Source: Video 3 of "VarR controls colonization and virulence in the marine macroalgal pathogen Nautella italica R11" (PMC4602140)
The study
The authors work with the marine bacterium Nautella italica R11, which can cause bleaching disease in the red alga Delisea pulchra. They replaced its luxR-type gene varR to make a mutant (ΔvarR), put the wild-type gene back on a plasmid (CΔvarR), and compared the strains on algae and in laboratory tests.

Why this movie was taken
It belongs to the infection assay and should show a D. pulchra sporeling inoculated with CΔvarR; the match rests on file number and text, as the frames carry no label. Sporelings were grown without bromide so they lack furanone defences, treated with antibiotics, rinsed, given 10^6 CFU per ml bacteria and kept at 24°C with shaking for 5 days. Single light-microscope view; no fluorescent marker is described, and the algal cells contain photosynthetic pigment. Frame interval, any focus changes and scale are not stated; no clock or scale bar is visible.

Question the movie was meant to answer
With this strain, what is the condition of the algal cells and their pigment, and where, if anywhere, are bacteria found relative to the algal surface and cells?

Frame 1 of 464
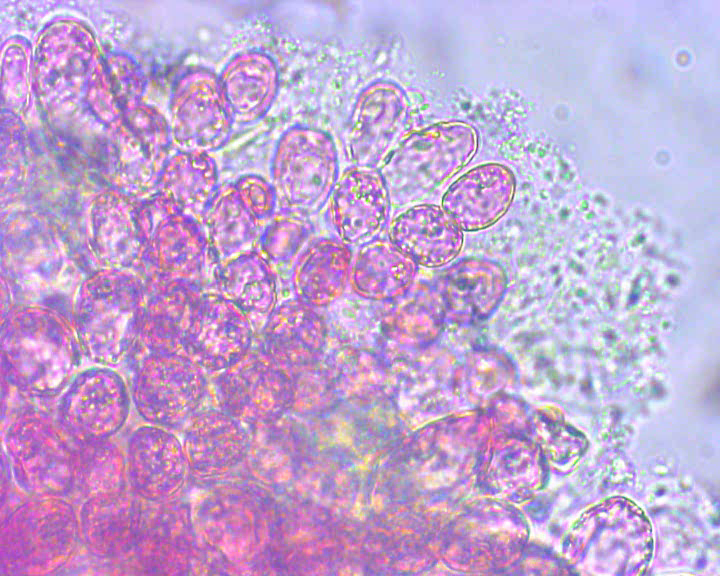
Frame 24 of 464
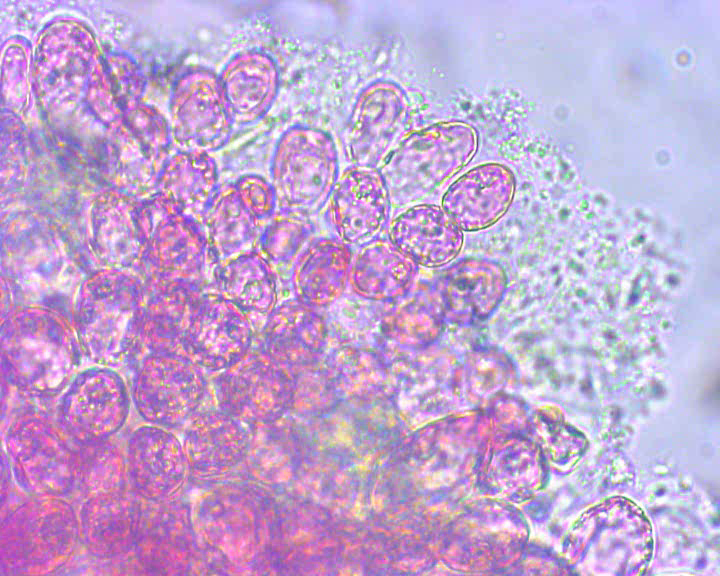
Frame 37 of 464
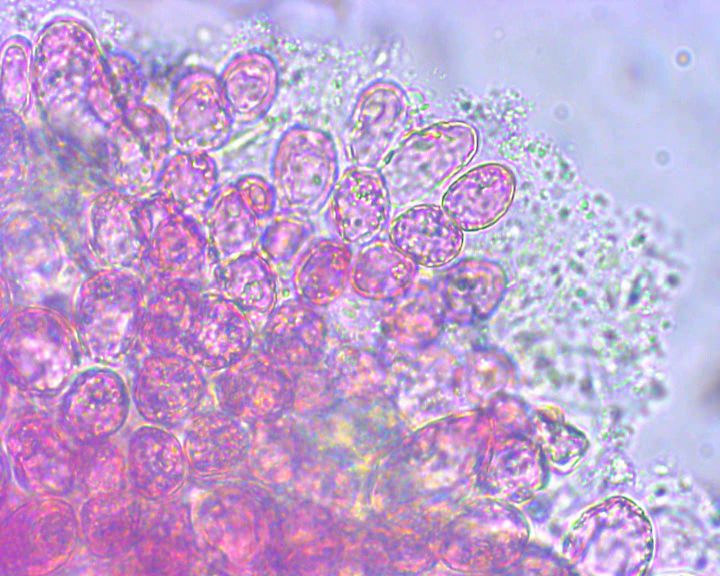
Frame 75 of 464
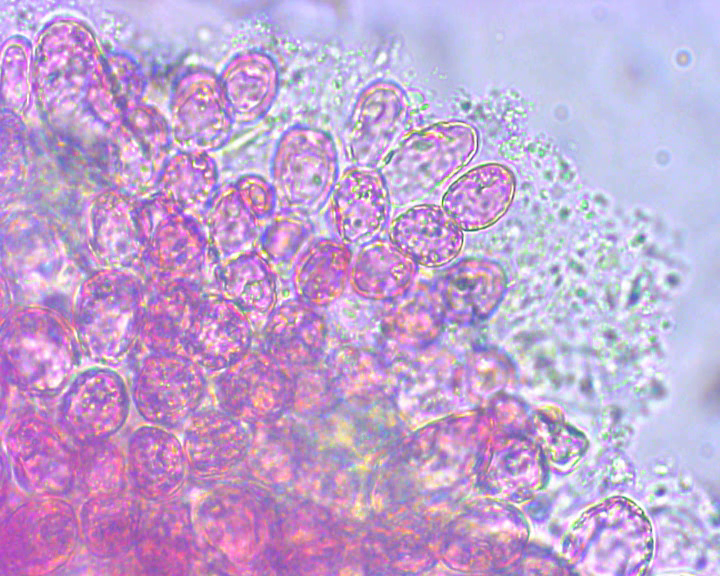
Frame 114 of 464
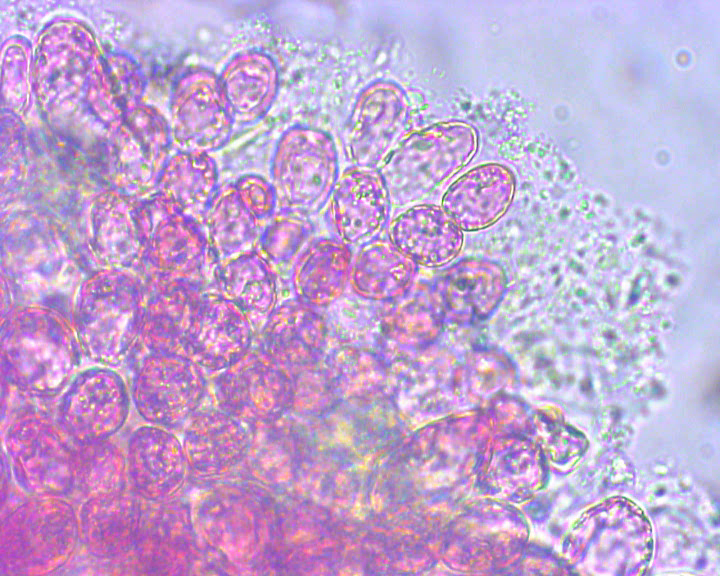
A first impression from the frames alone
Small bodies move continually inside host cells that keep their wall and pigment. Seen: bright bodies change spacing between sampled frames inside fixed outlines, with no net drift, no burst cell and no tint loss, while the contents of some neighbours in similar focus stay put. Established: movement of bacteria within the confines of an algal cell was used as the invasion criterion for this pathogen (PMC3230580). Inference: these may be intracellular bacteria present before bleaching. Brownian motion of algal inclusions in vacuoles, or in cytoplasm that has lost its structure after injury, predicts the same random confined motion. The match to the invasion criterion is therefore suggestive only.

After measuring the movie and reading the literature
Specks jiggle inside still-pink cells of infected seaweed
In a seaweed given disease-causing bacteria, tiny specks jiggle randomly inside 11 of 27 measurable algal cells, all still walled and pink, but the movie cannot show whether the specks are bacteria or the alga's own granules.

What the movie cannot answer comes first. Whether the moving bodies are bacteria or host granules needs tagged bacteria, a viability dye, sections and an uninoculated sporeling; none is in these files. The Methods say uninoculated controls were run, but none is shown.

This seaweed disease is scored by whether cells lose their pink pigment and whether bacteria get between or into them. The first reader noticed small bodies moving inside cells that keep wall and colour. That is real. The field barely drifts, yet motion fills particular cells and leaves sharp neighbours and the biofilm quiet. Of 27 cells with enough contrast, 11 move, 5 are ambiguous and 11 are still; a stricter cut-off leaves 7. Tracked bodies in six moving cells spread two to ten times further than in still cells at 32 frames. Steps tend to reverse, so the bodies jostle in confinement. A synthetic test shows the tracker would miss fast swimmers, though frame-to-frame similarity leaves little room for many of them.

The wild-type movie has 4 of 11 moving cells and the mutant movie 0 of 10, from one field each. The authors' wild-type invasion arrow falls on the most mobile cell. This fits either bacteria inside cells or host granules set loose by infection injury. I lean only slightly to host granules, 52% to 40%. The motion looks passive, and organelles in Brownian motion inside dying plant cells are published. But the same group scored invasion by bacteria moving within the algal cell, and a video legend of theirs describes motile cells inside algal cells. Banana work shows how easily the two are confused. I withdraw one argument: the granule cluster I took to be in a still cell is in a moving one.

Does motion come before fading? All 11 moving cells are pigmented, and none of three cells labelled faded moves. But still cells have nearly the same range of tint, and tint tracks motion even in the mutant movie, so depth and overlap probably contribute. Figure 1C is this field; its invasion arrow points between cells and no moving cell is labelled. One moving cell, full in the movie, has an empty apex in that still. That is a single cell, and the order of still and movie is unknown.

The basic finding is an already published sign of this infection. What remains new is a count and a hint.

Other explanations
1. Intracellular Nautella, moving weakly or by Brownian motion (about 40%). FOR: the same group scored invasion by bacteria moving within an algal cell, and its Video S1 legend says 'motile cells inside the algal cells' (PMC3230580); Figure 1A's 'i' arrow maps to the patch at (434,217) in Video 1; 0 of 10 cells with the mutant. AGAINST: no swimming-like runs (with its blind spot for fast bodies); Figure 1C's 'i' arrow points between cells; no marker or section. UNTESTED.
2. Ordinary granule motion in healthy cells, or coverslip pressure (about 6%). FOR: gentle pressure mobilised granules in banana cells; no uninoculated movie; one field per strain. AGAINST: 0 of 10 Video 2 cells, though that is one preparation.
3. Drift, focus or compression (about 2%). AGAINST: still cells of equal contrast in the same frames.
4. Active host transport: anti-correlated steps and no net drift argue against it; not scored.

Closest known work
Nearest: PMC3230580 (Fernandes 2011; passages opened; its Video S1 not viewed). Same alga and bacterium; invasion scored by bacteria moving within the algal cell; legend reports motile cells inside algal cells plus bleaching. Left as new: only the cell-by-cell count and the motion statistics, and that the 11 moving cells here keep pigment. PMC3466136 (lace plant; passages opened): organelles in Brownian motion in the vacuole of dying cells, ceasing after tonoplast rupture; no pathogen. PMC4038436 (banana; passages opened): Brownian-looking particles argued by staining to be bacteria; shows bright-field is ambiguous. PMC5489592 (passages opened): nothing on this motion there. Case et al. 2011, Environmental Microbiology: not opened.

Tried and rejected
Drift, focus, brightness and duplication as causes: rejected. Motion confined to pale cells: rejected. Clean separation of motion from fading: NOT upheld as a rule; motion and tint correlate only moderately in the main movie (Spearman 0.42, p=0.03, n=27), not clearly in Video 1 (0.35, p=0.29, n=11), and also in the mutant movie, where no cell passes the cut-off (0.70, p=0.02, n=10), so depth and overlap probably contribute. Fast swimming: not seen, not excluded by tracking. Area map: in the sharpest texture 11.7% moves in the main movie, 3.5% in Video 1, 0% in Video 2; at medium sharpness 12.9, 11.5 and 1.5%. Video 1 drifts up to 1.6 px, which may inflate its values despite correction. Deep Video 2 cells have too little contrast to count as negatives. Frame rate is not stated, so absolute diffusion is uncertain. Searches found no direct report of Brownian motion in injured red algal cells.

